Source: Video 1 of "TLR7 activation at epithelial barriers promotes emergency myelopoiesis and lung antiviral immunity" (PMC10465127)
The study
The authors apply R848, a chemical that activates the RNA sensor TLR7, to the skin of mice and examine what this does to monocytes (a type of white blood cell) in the blood, bone marrow and other organs.

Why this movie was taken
To view monocytes in living mice away from the treated site. Cx3cr1-GFP/+ mice were treated four times on the right ear with acetone (vehicle, left panel) or R848 (right panel). 24 h after the last treatment they were anaesthetised and the dermis of the contralateral, untreated ear was filmed by confocal intravital microscopy (10x objective). Green: GFP reporting CX3CR1-expressing cells; CX3CR1 is high on Ly6C-low monocytes. Red: 70 kDa rhodamine dextran injected into the blood, used to identify what is inside vessels. Each panel has its own clock, both starting at 0 sec; in the last usable frame they read 1166 sec (left) and 1792 sec (right), so the panels are not time-matched. In that frame the left panel is mostly black and the right is entirely black; the reason is not stated. Scale bars 100 µm.

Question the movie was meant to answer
Where are the GFP-positive cells relative to the vessels, and how do they behave, in each of the two treatments?

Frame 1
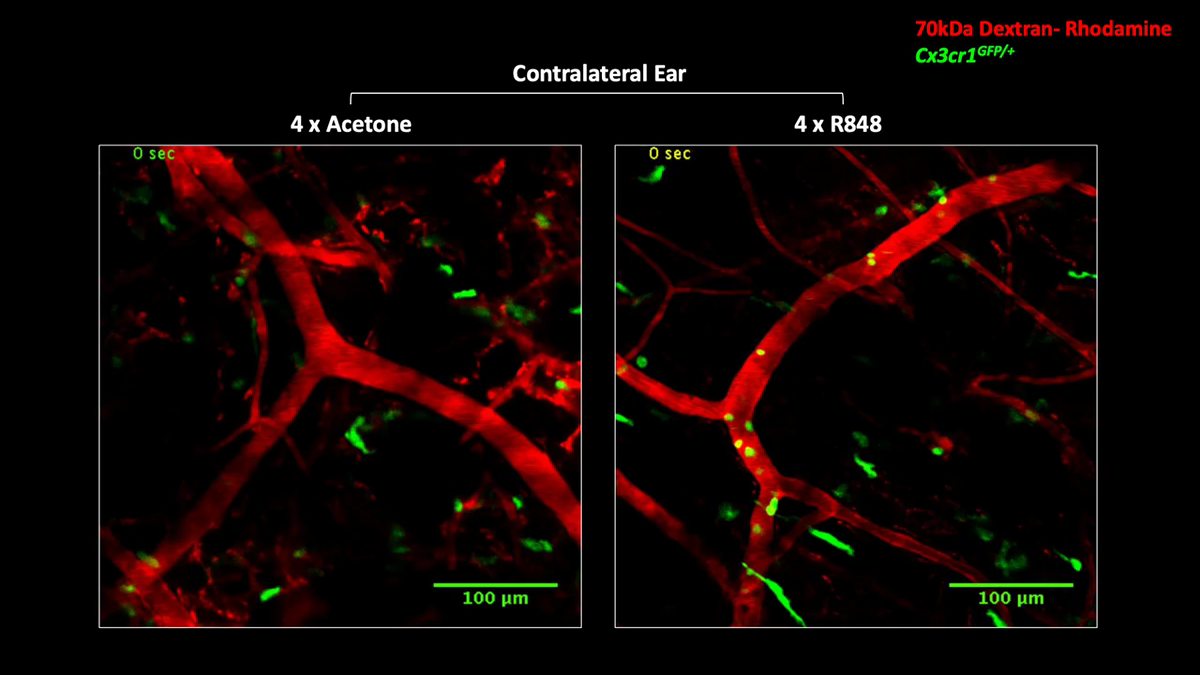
The dermal vessels carry blood, marked by the injected dextran, through skin populated by CX3CR1-expressing cells. In other work, Ly6C-low monocytes, which express CX3CR1 strongly, crawl along the inner face of small-vessel endothelium, holding on by integrins and clearing debris, while most other blood cells flow past. Resident dermal macrophages and some dendritic cells also express CX3CR1, so GFP alone does not identify a monocyte; position, shape and movement must help. The experiment asks whether TLR7 activation in one ear changes monocyte behaviour in skin that never received the drug.

At the start, the R848-treated mouse already has about a dozen compact, rounded GFP-positive cells, each roughly 8–10 µm across, along its main branching vessel, clustered near the junctions. Their size and overlap with dextran suggest monocytes within the lumen, probably held at the wall, although a cell just above or below the vessel could look similar. In the acetone-treated mouse, the main vessel is nearly free of such cells, with only a few near its ends. Both dermises contain elongated or irregular GFP-positive cells outside the large vessels, probably resident macrophages or dendritic cells. Whether the vessel-associated cells are crawling, stationary or passing through cannot yet be judged.

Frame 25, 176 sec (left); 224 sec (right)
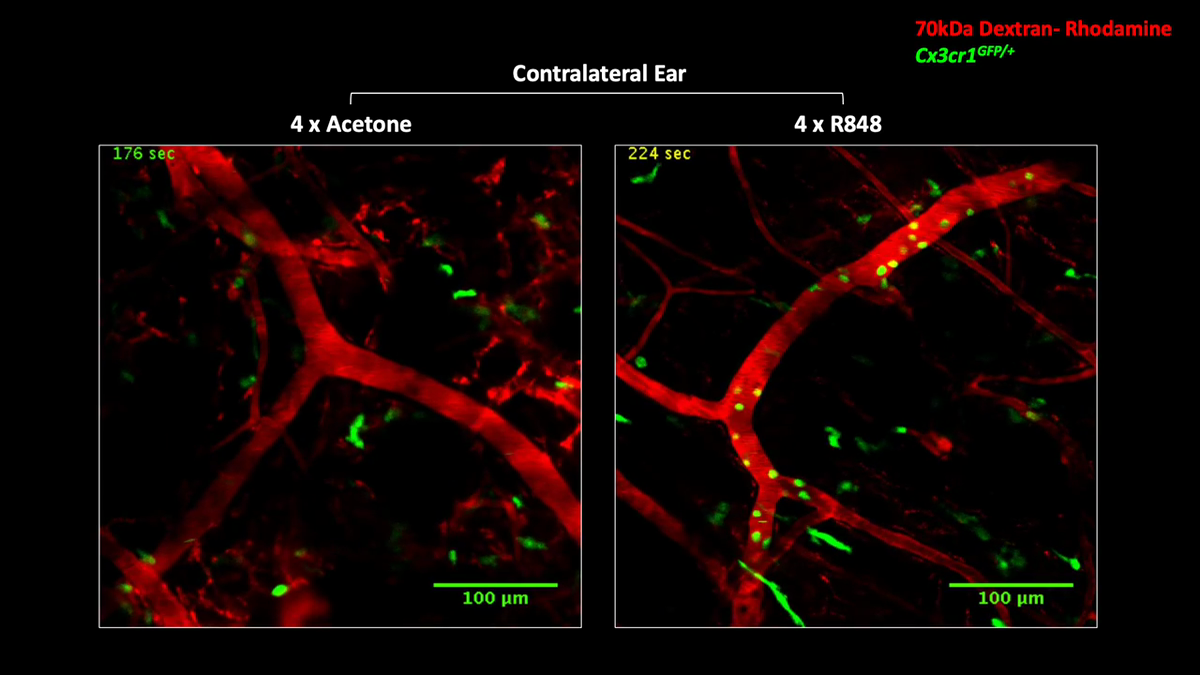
In the R848-treated mouse, most round GFP-positive cells behave as monocytes travelling inside the vessel, occupying new positions along the lumen from one view to the next. This corrects the earlier guess that most were held at the wall. Patrolling monocytes crawl at about 17 µm/min in dermal vessels elsewhere [PMC5742122] and should stay recognisable over half a minute; most here do not. Many are nonetheless slow enough to be scanned as round bodies, so they are probably rolling on weak bonds; faster cells leave thin dashes. About twenty are in view, but numbers dipped in between, so this is fluctuating traffic, not proven accumulation.

One monocyte does crawl. From 56 to 224 sec it follows the wall past the lower fork and into the side branch there, about 38 µm at 13 µm/min, the even pace expected of integrin-dependent patrolling. Another, just below that fork, keeps nearly the same place for the first minute.

Outside, many dermal cells stay put, but one elongated cell migrates about 36 µm toward the vessel.

The acetone-treated mouse's main vessels stay almost empty of round cells, with only occasional dashes. Along a small dextran-marked loop away from them, a GFP-positive cell advances about 40 µm at 14 µm/min, as a patroller in a capillary could.

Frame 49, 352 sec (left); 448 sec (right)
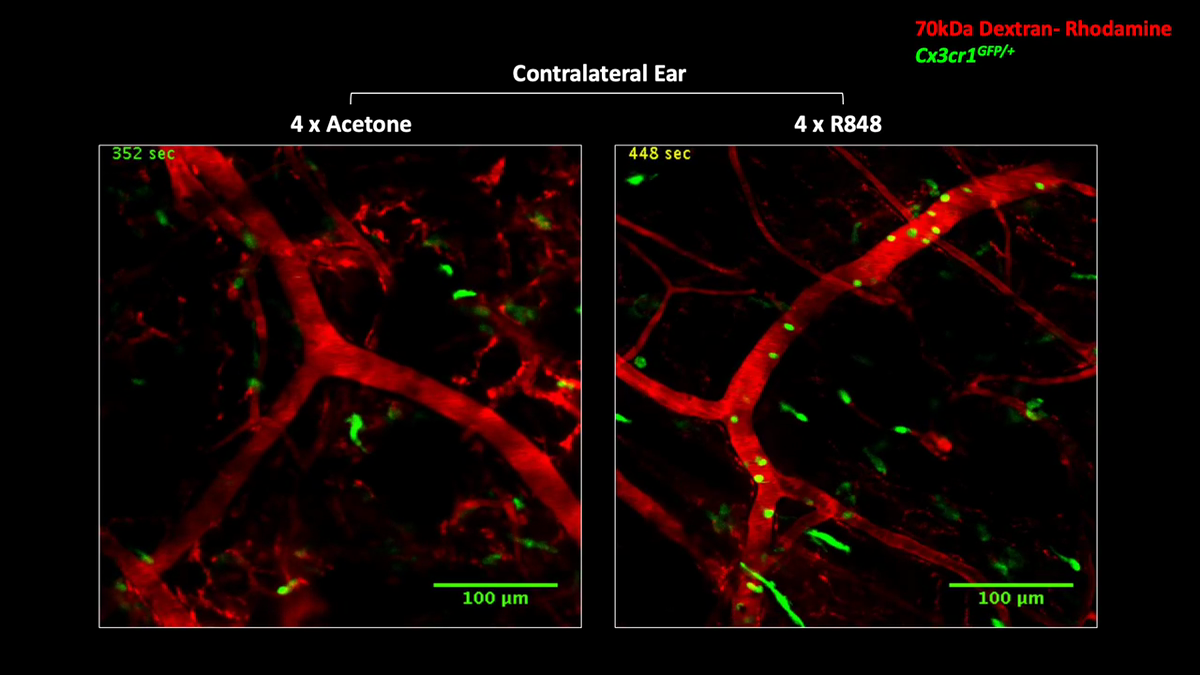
The R848-treated mouse keeps up a steady traffic of monocytes in its main vessel, with no net build-up. Their positions along the lumen change between views, and the total stays near twenty. One group of about four filled the branch at the upper fork, which had been and soon was again almost empty, so those cells crossed or left it within about a minute, too fast for typical crawling.

Slower cells move through the same bed. The crawler that entered the side branch at the lower fork probably continues along it, about 49 µm in 224 seconds (13 µm/min), although it is faint for two views near 300 sec. Just beyond that fork in the main vessel, a second, wall-hugging cell appears to creep roughly 15–20 µm toward the fork in under three minutes, although successive cells stopping there could mimic this.

The elongated dermal cell keeps migrating toward the vessel at about 10 µm/min. It could be a dendritic cell or an extravasated monocyte; no exit was seen.

The acetone-treated mouse's main vessels remain nearly empty of round GFP-positive cells.

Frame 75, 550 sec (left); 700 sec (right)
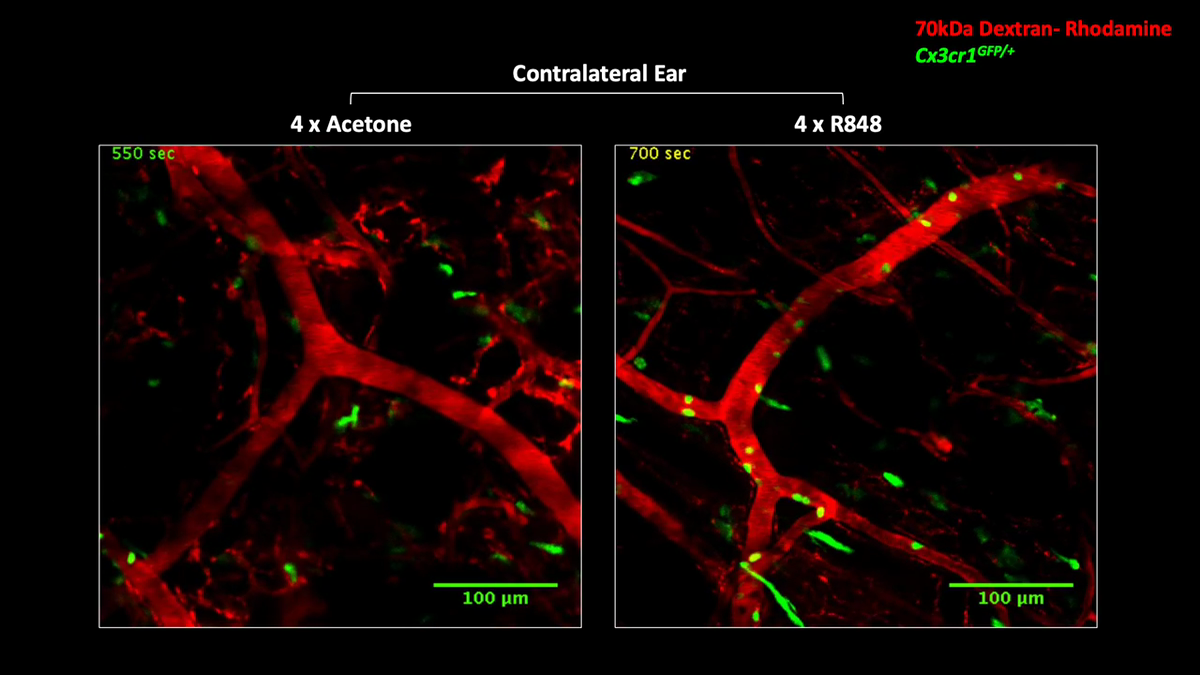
Two behaviours stay distinct among the monocytes in the R848-treated mouse: most pass through, while at least two crawl. The wall-hugging cell I suspected of creeping continues past the lower fork along the wall, roughly 40 µm in 252 seconds, advancing stepwise at about 10 µm/min. In the side branch beyond that fork, the other crawler moves steadily away from the main vessel, about 63 µm in the same time (15 µm/min). Such paths make a succession of different cells unlikely and fit the integrin-dependent patrolling described elsewhere. Flow direction is unclear, so I cannot say whether either moves against the current.

Around them, the central stretch thins, refills, thins and refills again, as expected of uneven transit rather than accumulation.

Away from the main vessel, an elongated GFP-positive cell advances about 60 µm in 168 seconds (roughly 20 µm/min) along the line of a thin dextran-marked capillary, so it is probably a monocyte crawling inside rather than a dermal cell. The migrating dermal cell, which follows no such vessel, reaches the main vessel's outer edge by about 616 sec and stops.

The acetone-treated mouse's main vessels remain almost clear, with one rounded cell near a vessel end; the irregular dermal cell below the fork reshapes nearly in place, probably probing its surroundings.

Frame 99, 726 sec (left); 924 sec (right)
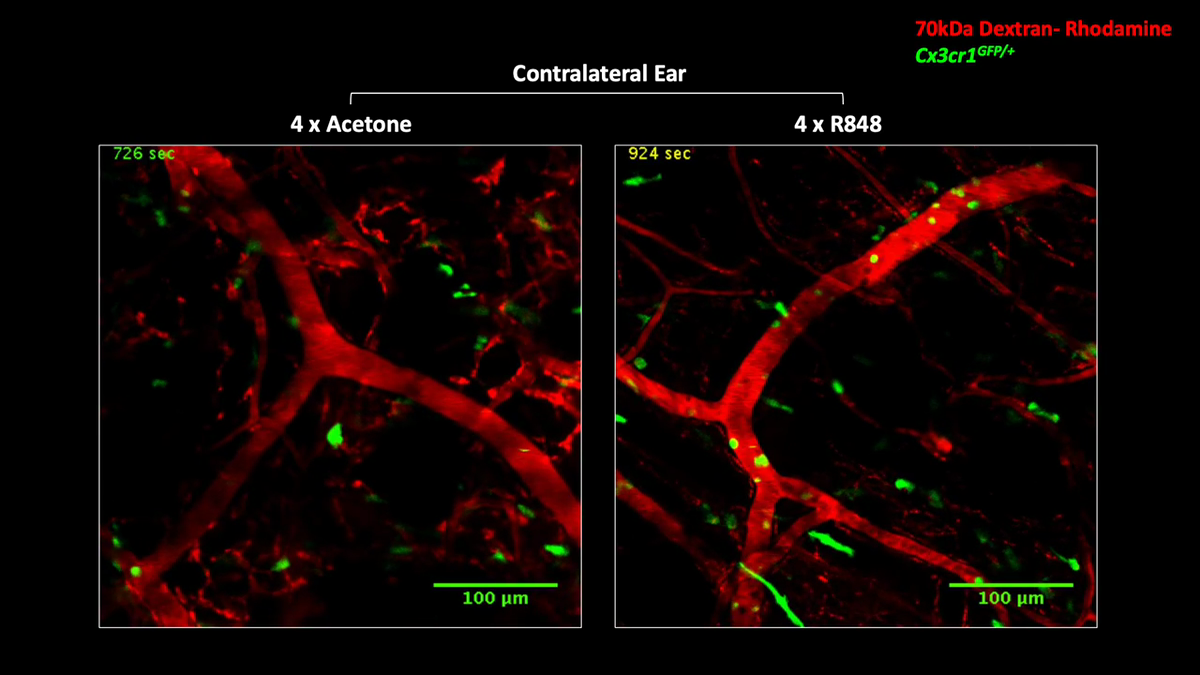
The R848-treated mouse's monocytes keep moving in uneven bursts rather than accumulating. They crowd the stretch between the forks by 840 sec, and about ten bunch in the upper vessel at 868 sec. By 924 sec that bunch has thinned and the lower side branch is almost cleared. Loosely held cells arriving in groups could produce this, though changes in blood flow may contribute. Through the crowd, the wall-hugging crawler probably keeps on toward the upper fork, slowed to about 6 µm/min, and the other crawler goes on down the lower side branch.

Elongated GFP-positive cells also move through capillaries. One slides about 30 µm along a capillary at the upper vessel within a minute. Another reaches the main vessel from the capillary described before, overlaps it by 840 sec and lies at its opposite edge by 924 sec, so it probably passes over or under the vessel.

In the acetone-treated mouse, the irregular dermal cell below the fork withdraws its extensions, becomes compact by about 660 sec and shifts its centre roughly 18 µm, as a dendritic cell or motile macrophage relocating would. The main vessels remain nearly free of rounded cells, but one in the vessel joined by the lower branch moves about 18 µm between 616 and 726 sec (10 µm/min), the pace of a patroller. A short dash in the right branch fits a fast-passing cell.

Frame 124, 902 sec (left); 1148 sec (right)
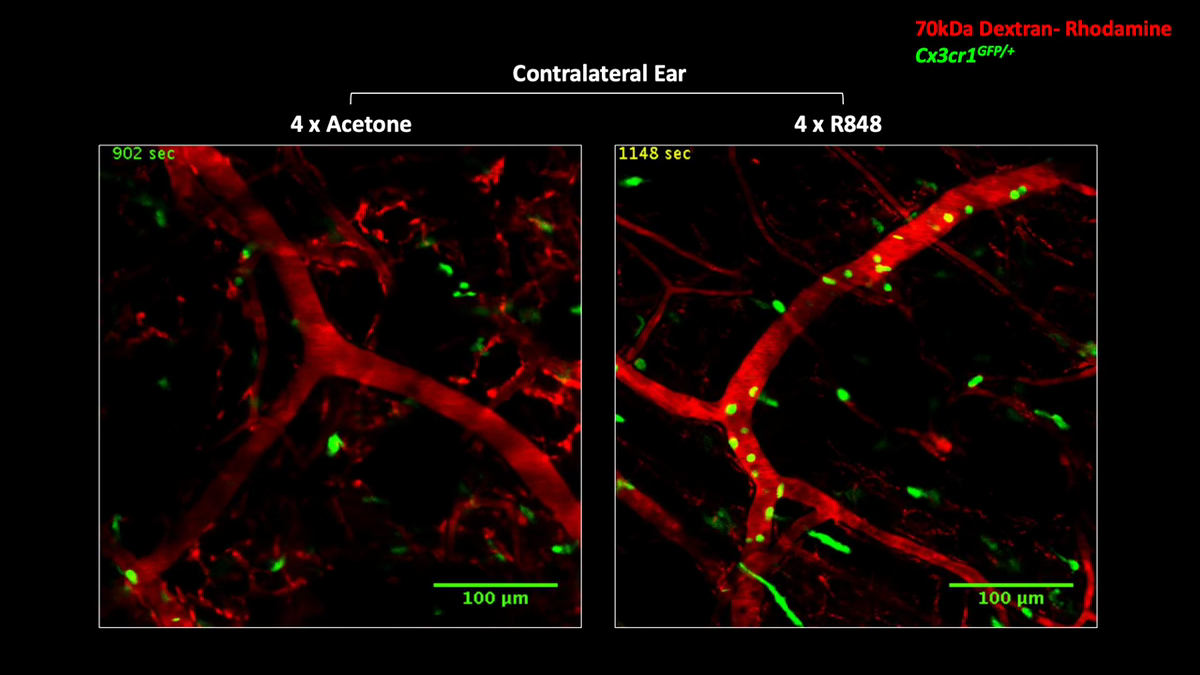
In the R848-treated mouse, a monocyte crawls along the vessel while others stream past it. Against the wall between the two forks at 924 sec, it advances toward the upper fork, covering about 28 µm in 224 seconds, or 7–8 µm/min. Such small, regular steps require continuous attachment, probably integrin-mediated. Its place, direction and pace match the wall-hugging crawler followed since the lower fork, so it is probably the same cell, which would mean sustained patrolling for over ten minutes.

Its neighbours are far less firmly held. Several monocytes fill the lower side branches at 980 sec and have almost gone 28 seconds later, faster than typical crawling. The main vessel then stays sparse, with about ten cells, until 1064 sec, and refills by 1092 sec, so traffic falls and recovers without lasting accumulation. In a thin vessel beyond the dermal cells, an elongated GFP-positive cell creeps at about 9 µm/min, as a patrolling monocyte could.

The acetone-treated mouse also has crawlers, though its main vessels stay nearly clear otherwise. In the vessel joined by the lower branch, the first rounded cell moves a further 30 µm or so at about 10 µm/min, and a second follows from 792 sec at a similar pace. Crawling therefore does not depend on the drug. The compact dermal cell shifts only slightly.

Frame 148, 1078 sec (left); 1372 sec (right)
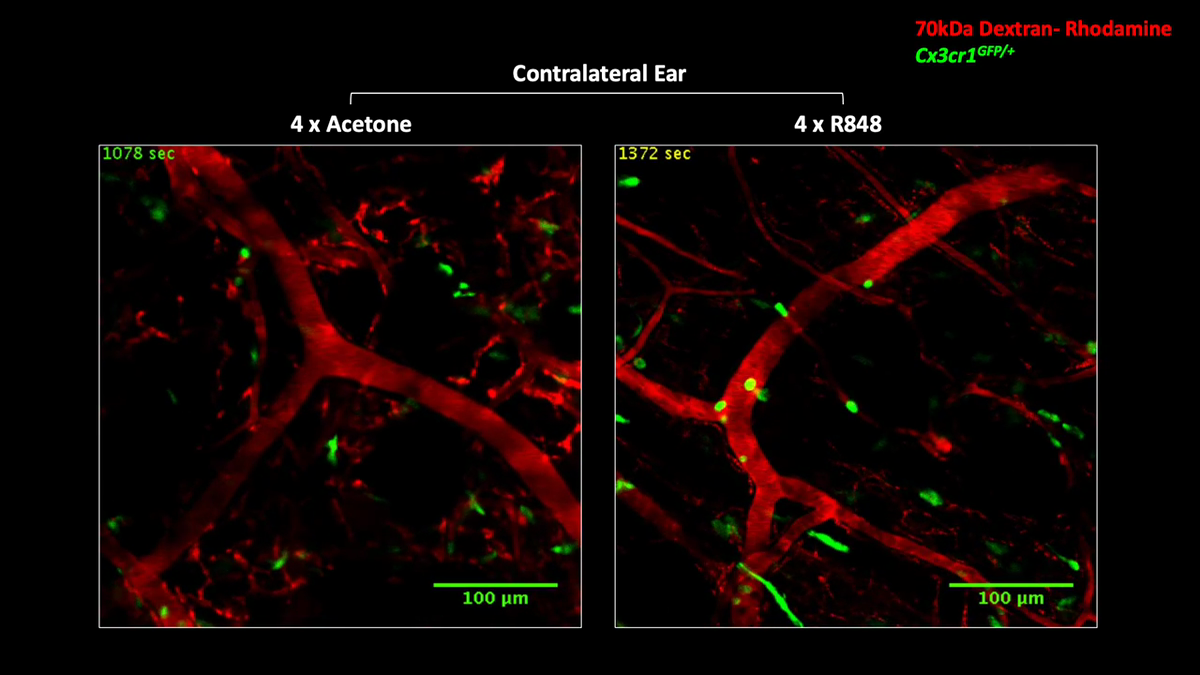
In the R848-treated mouse, the passing monocytes largely disappear again while a few firmly attached ones stay, separating the two behaviours more clearly. The main vessel stays busy until 1288 sec. By 1316 sec the stretch around the lower fork is nearly empty while a group occupies the upper vessel, and by 1372 sec that group has gone too, leaving about five cells in the main vessel. Dextran still fills the lumen and the dermal cells remain sharp, so loss of focus is unlikely. Fewer cells may be arriving, or faster flow may carry them by too quickly to be scanned as round bodies.

At the mouth of the upper fork's side branch, a monocyte holds nearly the same place from 1204 to 1372 sec, probably through integrins. It is probably the long-followed crawler, now paused. In the thin vessel away from it, the elongated cell rounds a sharp bend near 1176 sec and then moves along the other limb at about 24 µm/min, its path set by the capillary.

In the acetone-treated mouse, two rounded cells keep crawling along the vessel joined by the lower branch, the second covering about 39 µm in 176 seconds (13 µm/min) while the first reaches the edge of view. The other main vessels stay clear, and the compact dermal cell lengthens slightly again.

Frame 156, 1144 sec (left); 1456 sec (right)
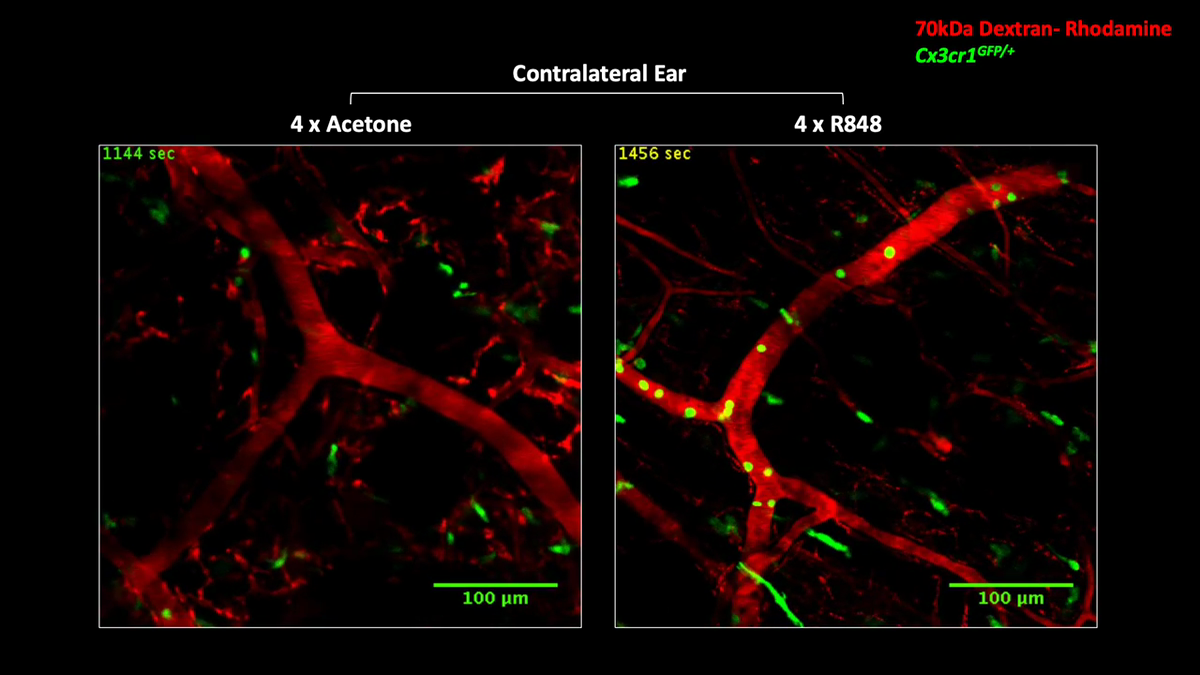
In the R848-treated mouse, the lull ends and the monocyte that had paused starts to crawl again. From the mouth of the upper fork's side branch it advances into that branch, away from the main vessel, by about 24 µm in 84 seconds, or roughly 17 µm/min. Its small, even steps fit patrolling, and its earlier hold was probably a pause within one long crawl that began beyond the lower fork.

Loosely held cells return abruptly. A string fills the stretch between the forks by 1400 sec, and more occupy the upper vessel at 1428 sec and the side branch at 1456 sec. The recent drop was therefore a brief gap in traffic, not a lasting loss.

Away from the main vessel, a GFP-positive cell lengthens and advances about 13 µm along the thin dextran-marked capillary used by earlier elongated cells. It is probably a monocyte crawling inside, though a perivascular cell could look similar.

In the acetone-treated mouse, the second crawler nearly stops in the vessel joined by the lower branch; the other main vessels remain clear of rounded cells.

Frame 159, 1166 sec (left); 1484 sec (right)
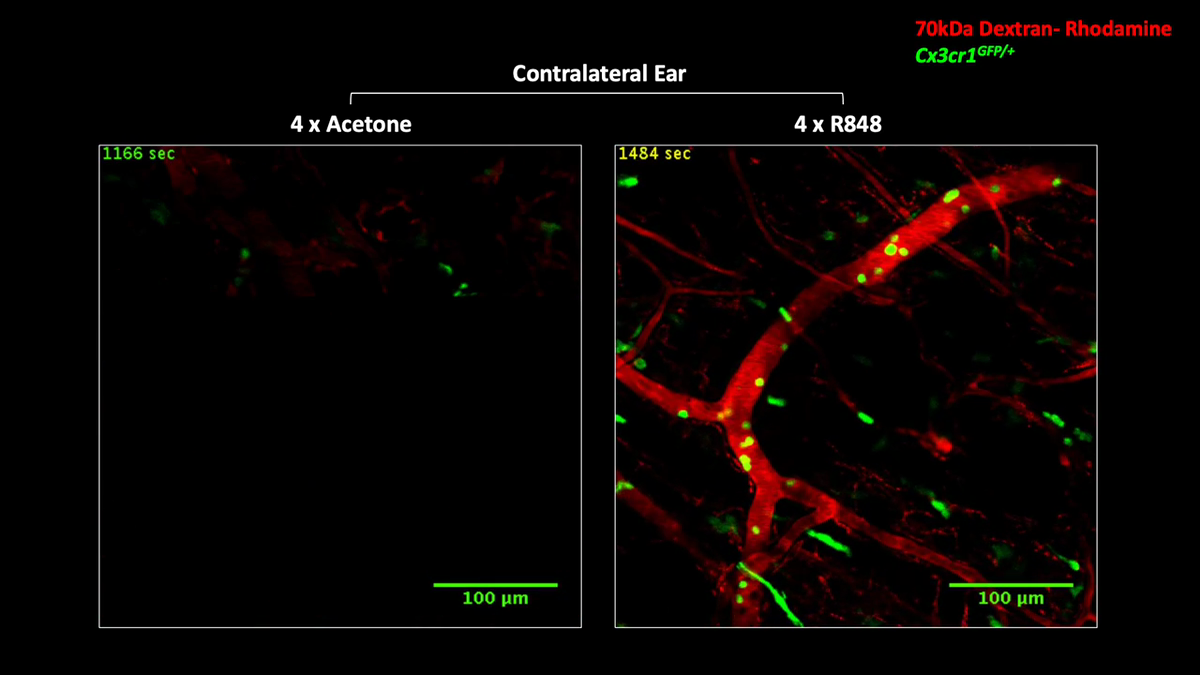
In the R848-treated mouse, the patrolling monocyte in the upper fork's side branch stays attached while its looser neighbours leave. It is probably the lone cell near the branch mouth, about 6 µm farther in after 28 seconds (roughly 12 µm/min), in the same direction as before. The string of monocytes deeper in that branch has almost gone in the same interval, so crawling and fast transit occur in the same vessel segment at once. Meanwhile a new group of rounded cells fills the upper vessel and others lie between the forks, so the traffic has shifted along the vessel without showing lasting accumulation.

The acetone-treated mouse's view ends here with a dim, incomplete scan, so the lost dextran signal does not show leakage or stopped flow. Its dimness suggests that each view may be built from several scans, in which case one moving cell could be drawn more than once and strings of spots would overstate cell numbers. For about 19 minutes this mouse's vessels carried very few rounded GFP-positive cells, two of them crawling. The contrast with R848 therefore lies mainly in the passing traffic, not in crawling itself, and rests on one field per treatment.

